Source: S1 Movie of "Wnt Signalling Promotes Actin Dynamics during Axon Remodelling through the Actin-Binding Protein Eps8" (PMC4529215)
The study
The authors culture rodent dorsal root ganglion (DRG) sensory neurons (from newborn mice or E18 rat embryos; which one was used here is not stated) on poly-lysine and laminin with NGF. They test whether and how the secreted signal Wnt3a acts on actin in growth cones, the motile tips of axons.

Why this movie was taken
It is the control half of a pair; the companion movie shows a neuron in Wnt3a medium. The neuron was electroporated with GFP-β-actin, so the grey signal reports tagged actin. It was placed in control medium about two hours later and filmed live the next day (about 16 h in medium) on an inverted Zeiss Axiovert microscope with heated stage and CO2 chamber. Single panel, one growth cone, one frame every 20 s for 3 min (10 frames). No clock or scale bar is visible in the frames supplied; pixel size is not given.

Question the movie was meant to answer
How much of the lamellar edge of a growth cone protrudes, and how fast do its filopodia move, over a few minutes in control medium, as a reference for the treated neuron?

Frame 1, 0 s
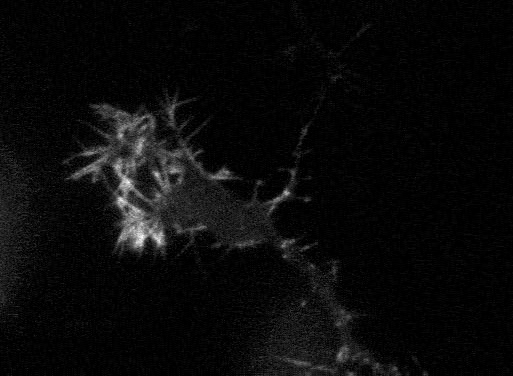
The growth cone steers a sensory axon by building and dismantling actin. In growth cones generally, filaments grow at their membrane-facing ends, as branched meshwork in lamellar veils and parallel bundles in filopodia, while myosin II and the push of new polymer drive actin rearward. The edge advances where assembly, helped by adhesion to substrates such as laminin, outpaces this flow. Here the question is how active this machinery is without added Wnt3a.

This neuron holds a large, spread growth cone, already polarised in its actin. GFP-β-actin is concentrated at the end farthest from the axon, in two actin-rich lobes: one broad with many filopodia, the other compact, intensely labelled and fringed with short spikes. Thick bundles link the lobes and run back toward the centre. The wide region behind is dim and even, probably a central domain with few filament bundles, holding microtubules and organelles that this label cannot show. Its dim label need not mark a monomer store: in Aplysia growth cones, monomer is more concentrated in the periphery (PMC3281045). Faint filopodia and small actin patches line its flanks, and the narrower axon shaft carries short protrusions too. A thin process with a bright actin focus at its base, probably a branch, leaves near the neck and reaches a faint, splayed set of strands, which could be its tip or a neurite it meets.

The cone is therefore equipped to protrude, but actin density alone cannot say which edges are advancing, holding or withdrawing.

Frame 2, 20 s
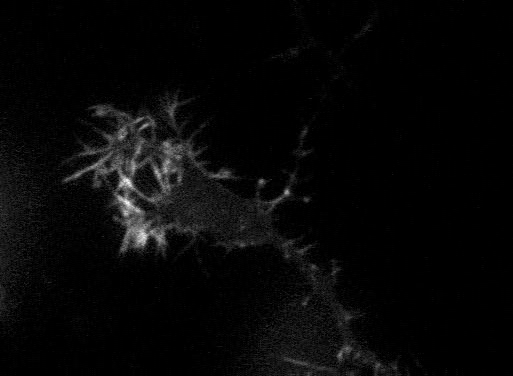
The growth cone is rebuilding its actin inside an outline that shifts only locally, so over these 20 s assembly at most edges is roughly balanced by rearward flow and disassembly. In the broad lobe, the diffuse GFP-β-actin now resolves into distinct bundles arching around an actin-poor gap, while a mottled patch builds up beside them near the flank, perhaps a small ruffle. A slight focus shift could sharpen the bundles, but would not explain such uneven changes.

At the lobe's outer corner, a veil has narrowed into a strand with a dense knob, as if its meshwork folded or was drawn together. Nearby, forked filopodia now form one straighter bundle whose tip lies slightly farther out; they probably zippered together, as crosslinked bundles can. The compact lobe has dimmed and split into clearer prongs without advancing. On the adjacent flank, a short bundle shortens and dims a little, while the faint, thin filopodia splayed below it persist. Control medium therefore supports fast turnover, but little net protrusion so far.

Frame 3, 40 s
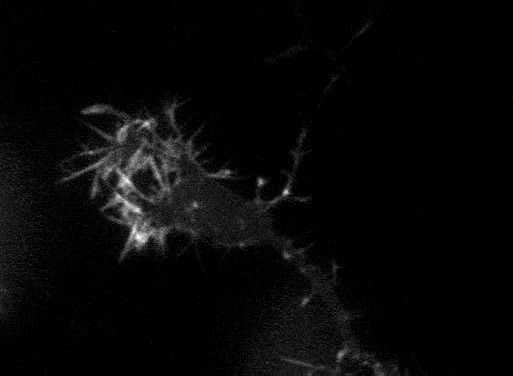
The growth cone has tipped towards protrusion along its outer face, so assembly there now outruns rearward flow at several separate sites. In the cleft between the two lobes, pointed processes with faint veil between them have pushed out where the edge was blunt 20 s ago. A stub beside the cleft has become a distinct spike, and the compact lobe's outermost prong has lengthened. Growth within 20 s fits filament elongation at the tips, probably fed by the monomer pool.

The knobbed strand at the broad lobe's corner has become a smooth blade reaching farther out, so the folding I suggested earlier did not lead to withdrawal. Behind it, short bars and a patch have given way to a continuous dense arc, perhaps a ruffle or filaments compacted by flow and myosin. The mottled flank patch has dispersed, which supports a transient ruffle.

Protrusion is local: the long filopodium gains little, and flank filopodia nearer the axon fade. A new punctum in the central domain could be an actin focus or labelled vesicle.

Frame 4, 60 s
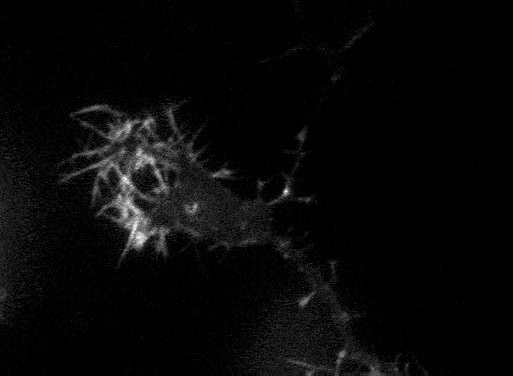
The growth cone keeps extending its outer face, but protrusion remains confined to particular sites. The corner blade has narrowed and lengthened, and its tip now meets the neighbouring filopodium. The two enclose a dim space, perhaps spanned by a veil too thin to register. The compact lobe lengthens its outermost spike slightly and draws a blunt stub into a clear prong. In the cleft, mesh fills in behind the new processes and links the lobes more continuously, as branched assembly would. The long filopodium holds its length, so its tip assembly and rearward flow are probably balanced.

Behind the edge, the dense arc has broken into oblique bundles, favouring a transient ruffle or contraction over a stable arc. Actin also gathers at the apex of the gap's bundles and along the flank near the neck.

The central punctum has opened into a horseshoe, making a simple spot less likely. Actin may be assembling around a vesicle or in a small dorsal ruffle, but this label cannot distinguish them.

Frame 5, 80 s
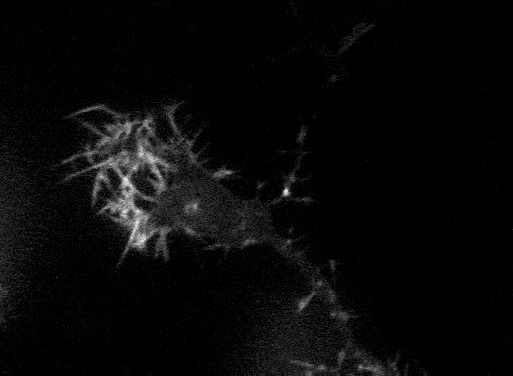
The growth cone's filopodia now behave independently at the corner of the broad lobe. The blade has kinked and pushed its tip farther out, while the neighbour it met has pulled back, opening the space between them. The contact was therefore brief, and the veil I suggested there is now unlikely. Assembly probably exceeds rearward flow in one shaft but not in the other, although the kink suggests that bending or swinging also moves the tip.

The two long filopodia gain slightly, and a faint strut or veil edge now joins them, possibly the start of a lamellar sheet. The cleft processes and the compact lobe's outermost spike hold their length, while a neighbouring stub resolves into two prongs. Protrusion is thus narrower than in the last two intervals.

Inside, actin at the gap's apex has extended into oblique bundles towards the central domain, as flow and myosin tension could produce. The central horseshoe has softened into a spot, but a slight focus shift could explain that.

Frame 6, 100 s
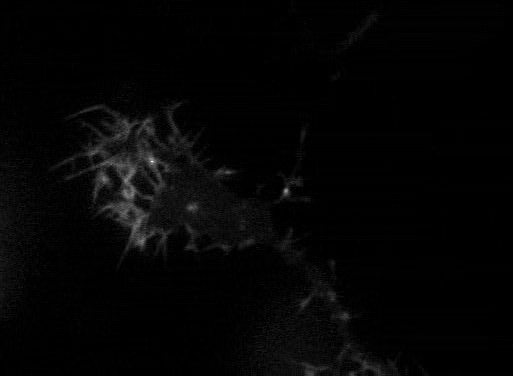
The growth cone now builds a new actin structure on its flank, beside the central domain and outside the two lobes. Where a short actin bar lay against this edge, an outward strand now ends in a splayed actin foot, probably made by branched assembly. A rim runs along the flank toward the neck, as it already did at 60–80 s, but the corner behind it stays actin-poor, so this is not yet a filled veil. A faint, thin filopodium, already present along the same line in earlier frames, leads outward from the foot.

The display is dimmer overall, so the lobes are best compared with each other: relative to the broad lobe, the compact lobe's tip has lost about a fifth of its GFP-β-actin since 80 s. Selective disassembly or rearward flow could do this; uniform bleaching would not.

On the outer face, turnover largely replaces advance. One long filopodium gains slightly while its partner shortens, and further cross-struts between them make a forming sheet more plausible, though not certain. In the cleft, a forked process has collapsed into a dense knot with one spike, probably by bundle merging or contraction. At the possible branch's base, short arms now splay beside its actin focus; in sensory axons such patches can precede filopodia (PMC8899016).

A sharp punctum at the gap's apex may be a compact actin focus, but one frame cannot exclude a detector artefact. The central spot persists, so it is unlikely to be noise.

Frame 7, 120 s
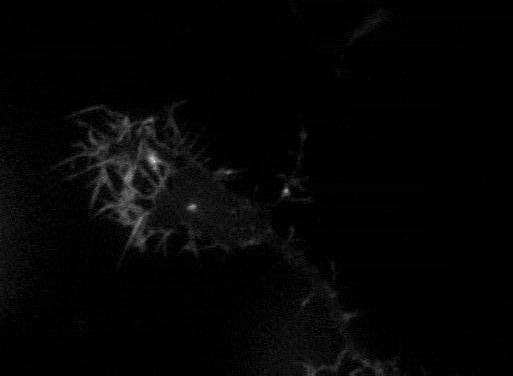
The growth cone is now remodelling mainly inside its actin-rich zone, while most of its outer edge holds. At the gap's apex, actin has built up around the punctum into a broad, intense patch, so a detector artefact is unlikely to explain the whole signal; local assembly or myosin-driven compaction could. Below it, bundles join into a rounded rim, and the ring-like link between the lobes fills into a thicker cable. The compact lobe's tip keeps losing actin, by about another fifth relative to the broad lobe, and is thinning from a mass into separate prongs.

In the cleft, the dense knot has reopened into a fork whose spike stays about as long, so the collapse was brief. The long filopodia hold their tips, but their cross-struts have mostly faded, weakening my forming-sheet idea. Beside them, a short filopodium has begun to extend. The split-tipped filopodium on the broad lobe gains a triangular web at its base, probably a small veil.

The flank foot has sprouted short spikes, one of them along the thin filopodium already there, while the rim toward the neck still encloses an actin-poor notch, so no broad veil has spread. The central spot is stronger and sharper but stationary; focus may contribute.

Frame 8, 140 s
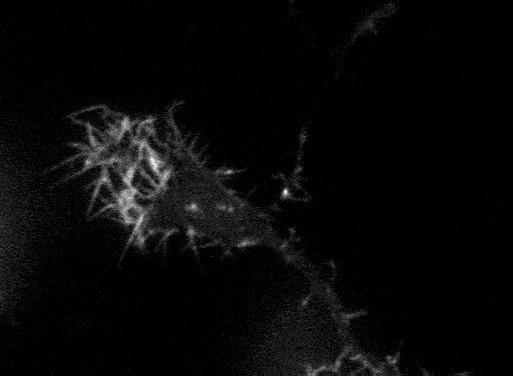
The growth cone keeps its overall reach while actin moves between sites. The whole field is brighter, so relative patterns are more informative than intensity. On the flank, the splayed foot has lost its width, leaving a dense base on a long thin filopodium. Because a faint filopodium lay along this line before the foot formed, the foot's actin probably dispersed or was drawn into an existing shaft, rather than turning into a new one. The triangular web at the split-tipped filopodium has also narrowed to a curved strand, so that veil was short-lived. At the corner, the blade and its neighbour meet again, enclosing a space. The long filopodia hold their length, with faint ends easier to see, while the short filopodium beside them keeps extending.

The compact lobe's tip has lost about half its actin since 80 s, whereas the broad lobe has not. Farther in, the apex patch has spread into a wedge along its bundle and the sharp punctum is gone, while a dense bar thickens the gap's inner rim and actin surrounds a hole in the compact lobe. Flow and myosin could gather bundles this way. A pair of foci strengthens neckward of the persisting central spot, either local assembly or vesicle-associated actin.

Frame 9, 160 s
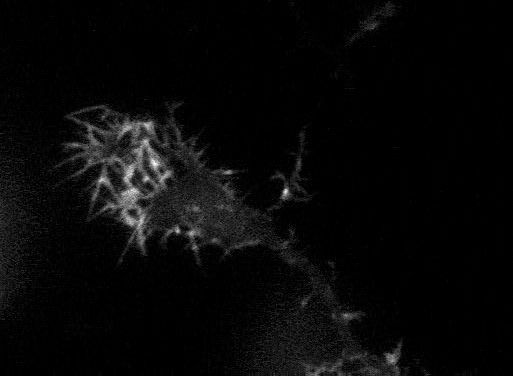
The growth cone shifts back toward local exchange, with the longest reach shrinking while shorter edges extend and thicken. Both long filopodia have pulled in slightly, so rearward flow or tip disassembly now exceeds assembly there. The short filopodium beside them lengthens again, neighbours are denser and diffuse actin fills between their bases, possibly a low veil. The corner blade and its neighbour still meet at a sharp tip, and the cleft fork keeps converging with the next spike of the compact lobe, though touching tips need not be crosslinked.

Inside, the apex wedge shrinks, while the gap's oblique bundles reorganise around a new node, and two patches near the outer rim join into an arch. Merging and myosin-driven compaction could explain this.

On the flank, the thin filopodium has gained dense, beaded actin along its inner part while its faint outer part still reaches about as far, so actin is filling the shaft rather than the shaft withdrawing. The corner between this filopodium and the neck rim, so far actin-poor, fills nearly to the level of the central domain, probably a small veil or spreading cytoplasm. A dense focus forms at the base of a neighbouring curved process. The central domain brightens by about a third relative to its surroundings, so a focus shift or diffuse actin may contribute; the central spot and the neckward pair still lose strength.

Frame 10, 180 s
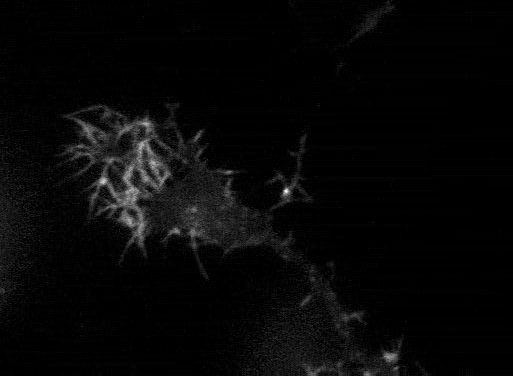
The growth cone ends the movie still exchanging actin between sites without net advance. On the flank, dense GFP-β-actin now runs along the whole thin filopodium, whose outer half was faint 20 s ago, while its tip lies only slightly farther out. Filament bundling or assembly has therefore strengthened an existing shaft more than it has lengthened it. The corner beside it stays filled, so this small stretch of flank has kept its gain. The focus at the neighbouring process has broadened into a cap. On the opposite flank, two short spikes have become distinct, while the long filopodia draw in a little more.

The cleft fork and compact-lobe spike have separated at their tips, so that contact was transient, while actin has condensed at the fork's apex. The compact lobe's two flank prongs keep their tips but now share a longer stem, consistent with bundles zippering from the base. Inside, the node I described has given way to parallel oblique bundles joined by a short bar.

Over three minutes, this control cone shows rapid filopodial turnover, small local veils and a selective loss of actin from the compact lobe, but no broad, sustained lamellar protrusion. Without a scale, speeds stay relative, and Wnt3a's effect cannot be judged from this cone alone.

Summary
A growth cone protrudes where actin assembly outpaces rearward flow and disassembly. This DRG cone, in control medium, kept most of its GFP-β-actin in two lobes ahead of a dim central domain and rebuilt that network for 3 min without sustained net advance. At 20 s, bundles resolved around an actin-poor gap while the outline shifted only locally. Between 40 and 80 s, the outer face gained locally, with new spikes in the cleft between the lobes and a lengthening blade at the broad lobe's corner. From 100 s, turnover largely replaced advance: one long filopodium held its reach until 140 s while its partner shortened at 100 s, both drew in by 160–180 s, and a short neighbour lengthened from 120 s; the blade kept its gain. The compact lobe's tip lost about half its actin between 80 and 140 s while the broad lobe kept its own. On the flank, a splayed actin foot (100 s) formed at the base of a faint filopodium, whose shaft filled with dense actin by 180 s. Inside, oblique bundles subdivided the gap. Flow and myosin probably contributed, but neither was measured.

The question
This movie answers the question partly. Filopodia change visibly within 20 s, by extending, shortening, bending, meeting and separating; the 40, 80, 140, 160 and 180 s frames show this best. With filopodia smoothed away, roughly a fifth of the outline advanced in an average 20 s step (range about 10–30%), a similar share withdrew, and the area grew by only 4–8% over the movie. The same measure on the companion Wnt3a cone gives about a third advancing and nearly 40% growth, so it can detect sustained spreading. Candidate veils appear in the cleft (40–60 s), at the split-tipped filopodium (120 s, gone by 140 s) and in the flank corner beside the foot (filled at 160–180 s); none became a broad sheet. Without pixel size, neither edge length nor tip speed can be given in physical units. Thin veils may be missed, and 20 s gaps hide fast reversals. One cone per condition cannot show the normal range or prove Wnt3a's effect.

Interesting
1. The flank foot (100 s) formed where a faint filopodium already lay, then lost its width as dense actin spread out along the shaft (140–180 s). Foot actin may feed or bundle into an existing filopodium. I am confident of the sequence, less that the faint filopodium was the same one throughout, and not of the mechanism. Test: image Arp2/3, fascin and Ena/VASP at 1–2 s intervals, with and without CK-666.

2. The compact lobe lost actin while the broad lobe did not, so uniform bleaching is unlikely. Local disassembly, flow or a tilt out of focus could explain it. Test: track actin speckles with a membrane label and z-stacks.

3. The actin-poor gap was open at 40 s but crossed by oblique bundles at 100–180 s. Contraction may gather filaments around a region occupied by microtubules or organelles. The change is clear, its cause unknown. Test: label myosin II and microtubules, and add blebbistatin.

4. The possible branch kept a bright actin focus near its base throughout, which strengthened and sprouted short arms from 100 s, while actin in its distal strand reached farther out from 100 s. The branch may be advancing while the main cone holds. Confidence is low, because its middle faded from view and focus changes or another neurite could mislead. Test: use a membrane label, z-stacks and longer filming.

